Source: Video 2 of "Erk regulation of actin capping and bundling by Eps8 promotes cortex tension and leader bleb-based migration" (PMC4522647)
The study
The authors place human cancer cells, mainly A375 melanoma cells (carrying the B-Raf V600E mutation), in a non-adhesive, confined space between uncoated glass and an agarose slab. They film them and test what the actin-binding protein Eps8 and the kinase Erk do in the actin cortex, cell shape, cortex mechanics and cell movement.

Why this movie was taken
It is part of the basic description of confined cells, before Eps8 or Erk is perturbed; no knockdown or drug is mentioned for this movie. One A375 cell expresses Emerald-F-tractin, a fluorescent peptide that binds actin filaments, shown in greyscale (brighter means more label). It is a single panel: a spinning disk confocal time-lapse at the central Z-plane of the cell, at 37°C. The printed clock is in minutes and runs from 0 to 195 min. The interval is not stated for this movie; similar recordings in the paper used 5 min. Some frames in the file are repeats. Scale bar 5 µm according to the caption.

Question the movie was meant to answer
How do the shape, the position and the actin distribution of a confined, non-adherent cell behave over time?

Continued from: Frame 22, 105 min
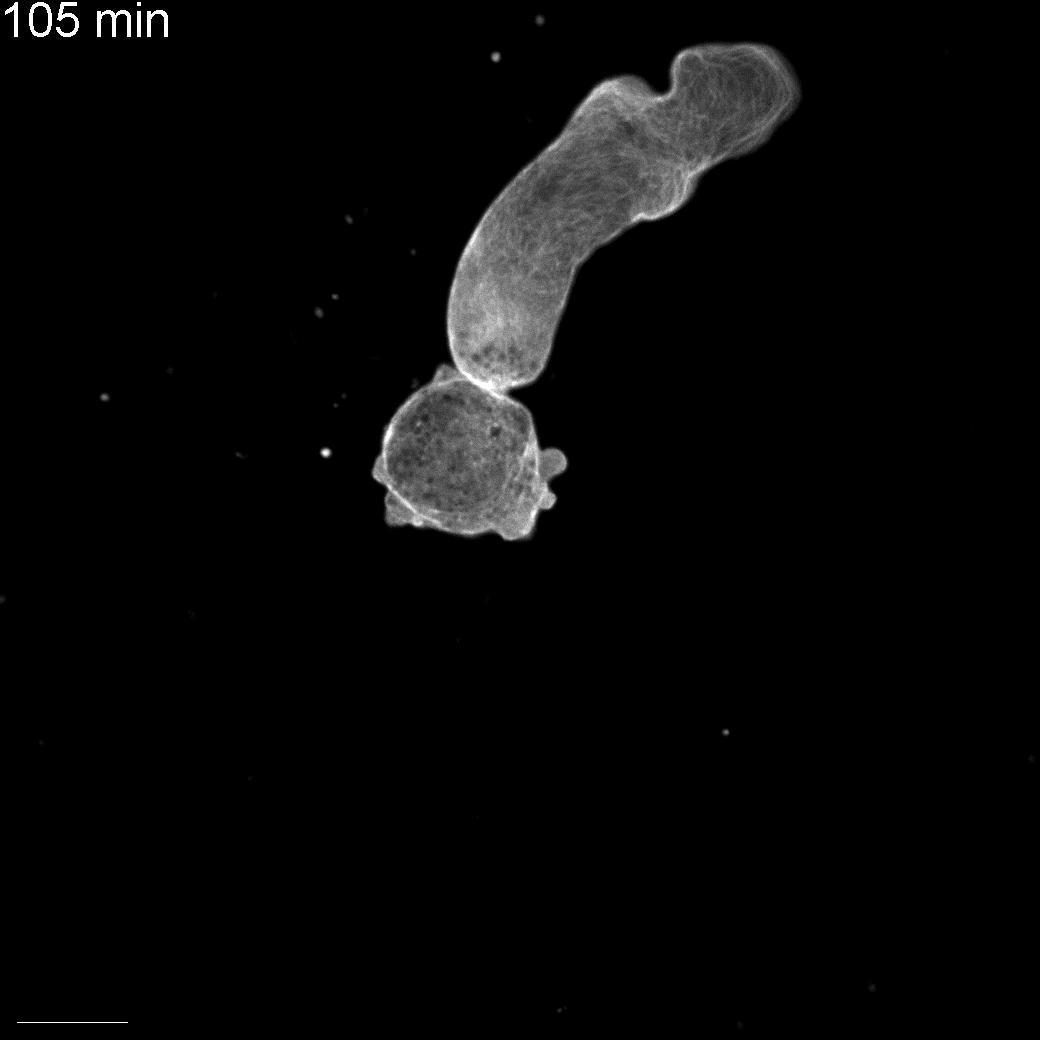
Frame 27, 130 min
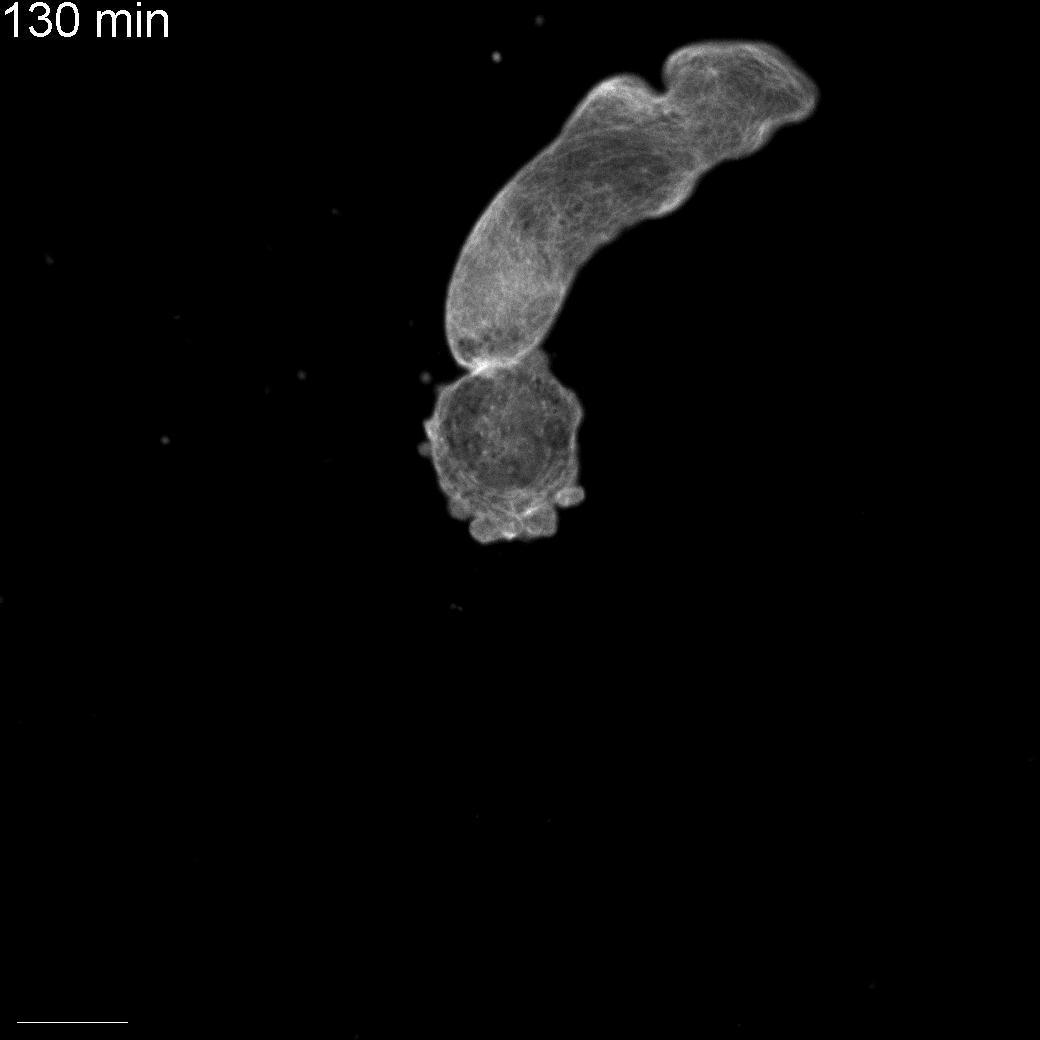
The cell keeps its long front almost fixed while its small rear swings on the neck, so the polarity holds but the hinge is active. By 110 min the neck is drawn into a thin, F-tractin-dense strand running onto the rear's flank. It shortens by 115 min and condenses by 120–125 min into an intense knot as the rear comes into line behind the front. Contraction of this actin cable probably reeled that flank in and turned the rear, though uneven blebbing pressure could have helped. A bright speck inside the rear at 115–120 min may be leftover cable.

By 130 min the knot is flatter and dimmer, with a bleb beside it. Blebs crowd the rear's far pole, outside F-tractin arcs that probably mark old cortex.

The front's tip reshapes and extends less than 1 µm, and its actin stays denser toward the neck. The neck shifts about 1 µm forward, but the rear's far margin does not advance: the cell realigns without clear travel.

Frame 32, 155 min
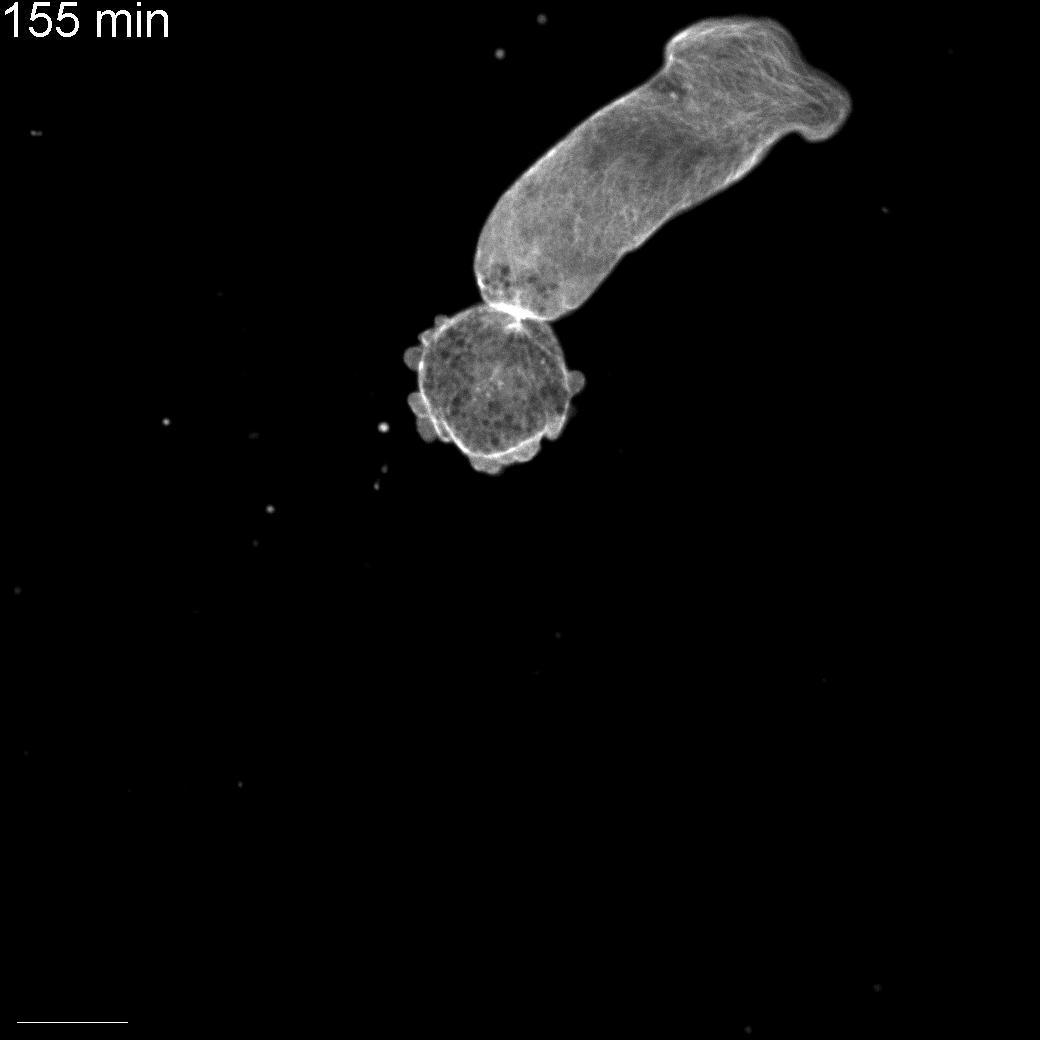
The cell now shows its first convincing travel: its far rear moves about 3 µm forward, while background specks move only about 0.2 µm, so stage drift cannot explain it. The order is inchworm-like. The tip advances roughly 1.5 µm, mostly by 140 min, the neck follows over the same period and beyond, and the rear's far margin moves mainly after 140 min. The front also straightens, loses the notch near its tip, and becomes slightly shorter and broader, so part of the rear's gain is shortening.

The neck's F-tractin signal is weakest around 135 min, when organelles gather just ahead of it, and then condenses by 145–155 min into a dense knot with short radiating strands. A contractile knot probably couples the rear to the front and tows it. In other confined cells, tip-to-neck cortical flow supplies propulsion through friction [PMC4328143, PMC8253594]. Here the actin slope that would fit such flow is weakening: label in the tip fifth of the front was about 0.7 of that next to the neck at 130 min, nearly equal at 140 min when the tip pushed out, and about 0.8 at 155 min. The travel therefore does not follow a steeper gradient, and flow itself remains unresolved.

The rear rounds up inside a bright cortical ring, with blebs now also spread along its flanks, consistent with continued pressure.

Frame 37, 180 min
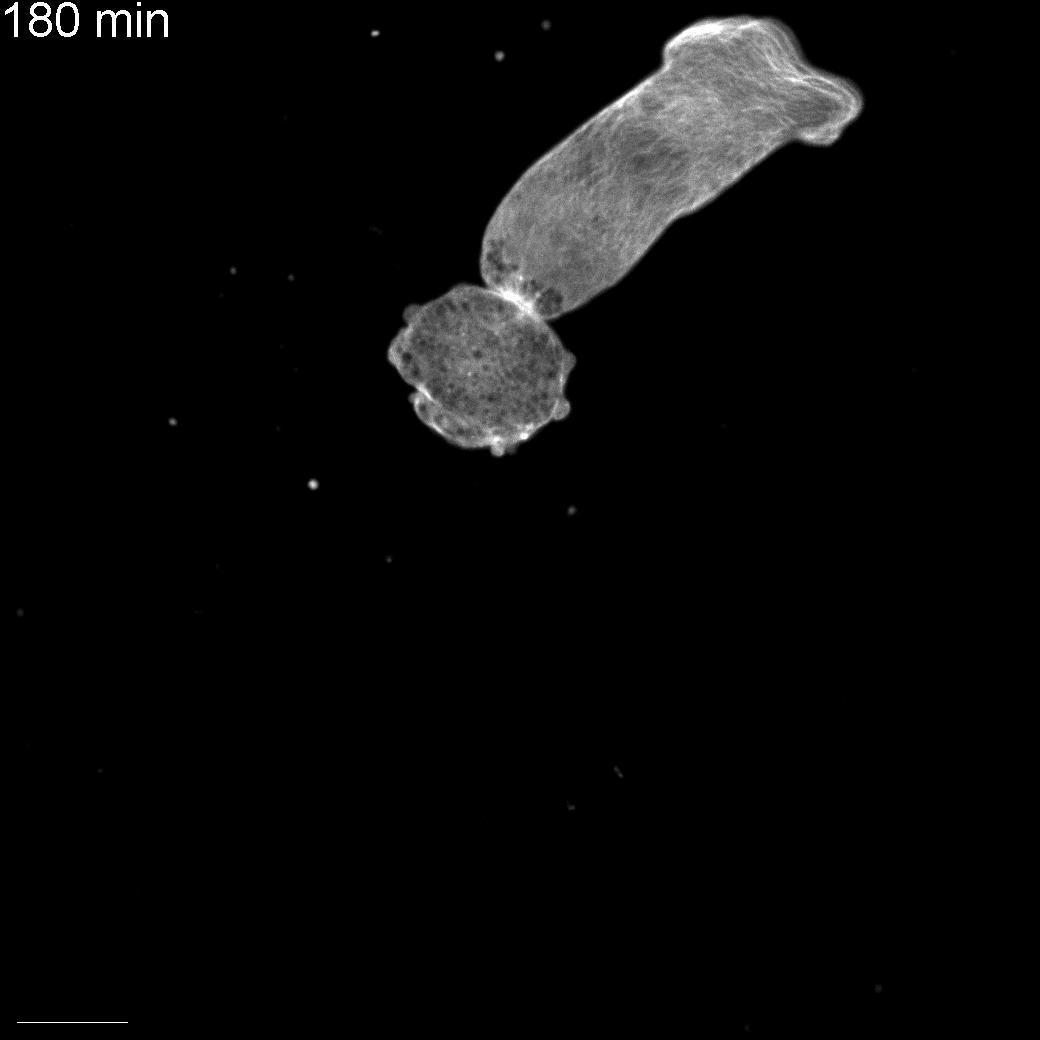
The cell keeps its polarity but almost stops travelling: background specks hold to about 0.2 µm, while the neck and far rear advance by less than 1 µm and the tip extends only about 0.5 µm, at its side lobe. The burst ending at 155 min was a step, not the start of steady migration.

The rear stays pressurized. Its bright ring dims and its many small blebs thin out by 170 min, then by 180 min a broad, organelle-containing crescent bulges beyond an F-tractin arc on its far side. This is probably membrane lifted off old cortex, with organelles following through gaps.

The front's actin redistributes during the pause. The tip gains bright, nested filament bundles, perhaps from repeated small detachments and cortex rebuilding, or from folding, while the neck knot persists but its label in excess of the rest of the cell falls by about a third. Label at the tip end goes from about 0.8 of that next to the neck at 155 min to about 1.3 times at 180 min, so the slope has reversed. Slower clearance of actin from the tip toward the neck could do this, as could faster assembly at the tip. Organelles ahead of the knot remain packed against the neck; rearward cortical flow could hold them there, though so could simple trapping.

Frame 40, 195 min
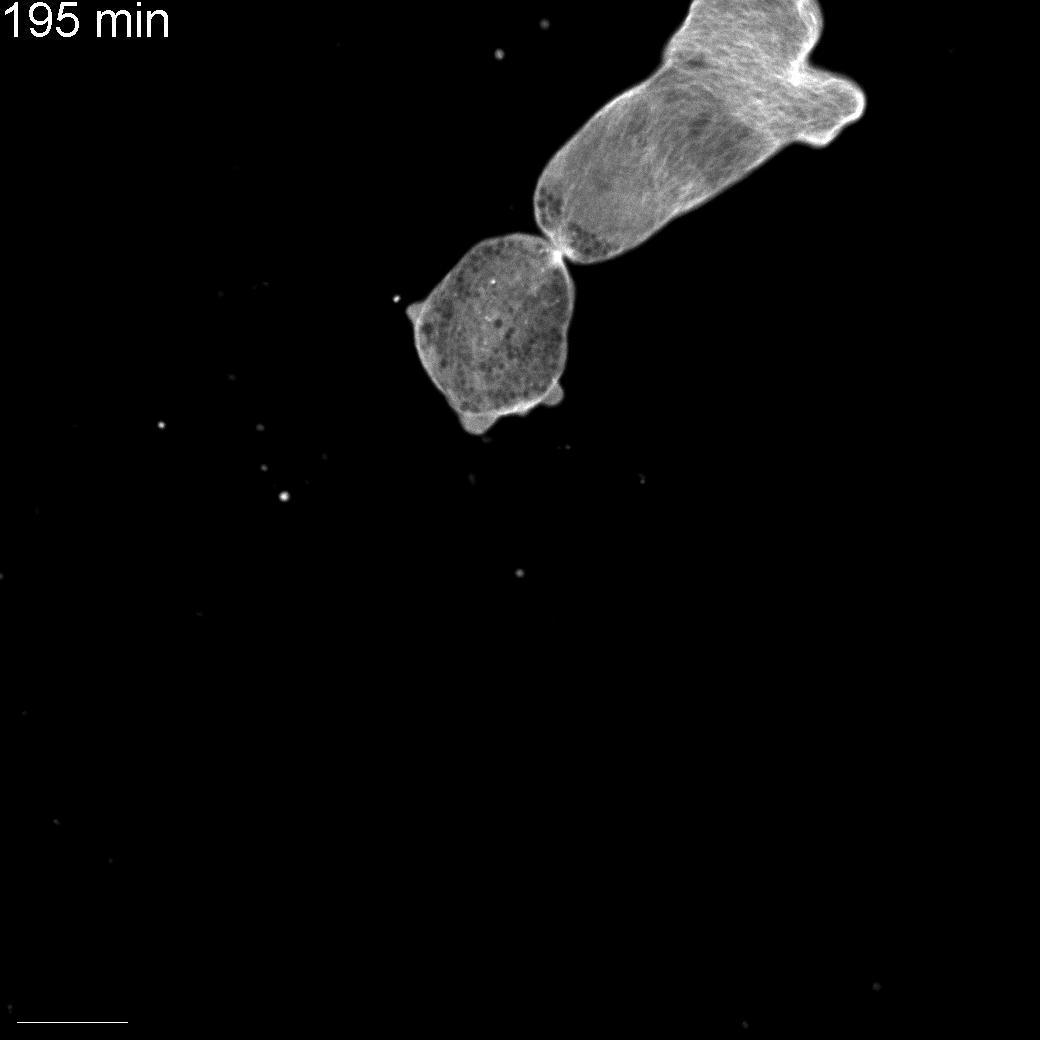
The cell takes a second forward step by bursting through its own tip, so its travel is episodic rather than steady. The tip largely holds its outline until 185 min. By 190 min a narrow bleb emerges between the old tip and the static side lobe, and by 195 min it has merged with the old tip into a broad, F-tractin-rimmed lobe running beyond the field.

The neck advances about 2.7 µm, fastest between 185 and 190 min, while background specks near the tip hold to about 0.1 µm. Pressure from contraction near the neck probably inflates the new lobe; retrograde cortical flow could also contribute, but remains unresolved.

The neck knot narrows to a point, organelles still trapped ahead of it. The rear stretches toward it, and its far margin gains only about 1 µm, so it is probably being towed. The crescent detached at 180 min is gone by 185 min, and fewer blebs remain.

Without visible lamellipodia, this confined cell went from multidirectional blebbing to persistent polarity with intermittent travel.

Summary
The cell's shape appears to be set by its contractile cortex, which pressurizes the cytoplasm. Weak sites release that pressure as blebs, and the blebs then assemble their own cortex. From 0 to 25 min the rounded cell blebbed at changing sites. By 40 min it inflated a giant bleb, then rerouted its contents, and by 60 min its probable nucleus had passed into a new front. By 70 min it was abandoning that front for another protrusion, which received most of the cytosol and probably the nucleus by 80 min. The neck tightened by 90 min, leaving a long front and a small, organelle-packed, blebbing rear. Travel came later, in steps: a slow advance between 130 and 155 min, a near-pause until 180 min, and a tip-bleb burst at 185–195 min. The file runs on to 300 min: the neck covers another 10 µm or so from 195 to 210 min, the front leaves the field, and from about 225 min the still-blebbing rear sits almost still at the field's edge. Contraction of rear and neck probably drives transfer and towing, but myosin, pressure and cortical flow were not measured here.

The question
The movie answers clearly for shape, and partly for position and actin, in one cell. Shape passes from round (0 min) through unstable multidirectional protrusions (50 min) to a stable two-part polarity (from 80 min). Position barely changes while polarity forms; from 130 to 195 min the neck advances about 6 µm and the far rear about 5 µm, well beyond speck drift, and the fastest travel follows. F-tractin changes from an uneven rim (0 min) to arched filaments in the front and a dense neck knot. Within the front its slope reverses: label at the tip is about half that near the neck at 105 min, 0.8 at 155 min, and 1.3 times it at 180 min, before the second step. Stable-bleb cells elsewhere are reported with a cortex-depleted front and rearward flow [PMC4328143], so a sparse tip is not a lasting feature of this cell. In another confined A375 cell of this study, filmed every 5 s, front F-tractin moves toward the neck at about 4 µm/min. Flow at that speed would cross this 20 µm front between two frames, so 5 min intervals cannot show whether it occurs here.

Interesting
1. Neck closure coincides with the end of axis switching: from 90 to 185 min the front keeps about 105–114 µm² and the rear about 45–50 µm² in this plane. The knot may act as a valve that prevents cytosol return. The timing is clear; causality is a guess. In another confined A375 cell of this study, a photoconverted soluble protein spread along the bleb but showed no further build-up in the body over 10 s; this shows restricted diffusion, not blocked pressure-driven flow. Ablating the knot, or locally inhibiting myosin II, should let the front drain if the valve idea is right.

2. Organelles sort: most stay in the rear, while a small group remains just ahead of the neck from 80 to 195 min. Cortical flow, crowding or tethering could hold them there. The persistence is clear, though their identity is unknown. Organelle and nuclear markers with fast cortical imaging would separate these options.

3. Chains of small blebs precede large protrusions twice (35–40 and 65–70 min). Repeated rupture may weaken one cortical site until it yields. Confidence is low, with two examples and the transitions unseen. Second-scale imaging of membrane, actin and membrane–cortex linkers, plus small laser cuts, could test whether repeated local damage triggers a large bleb.

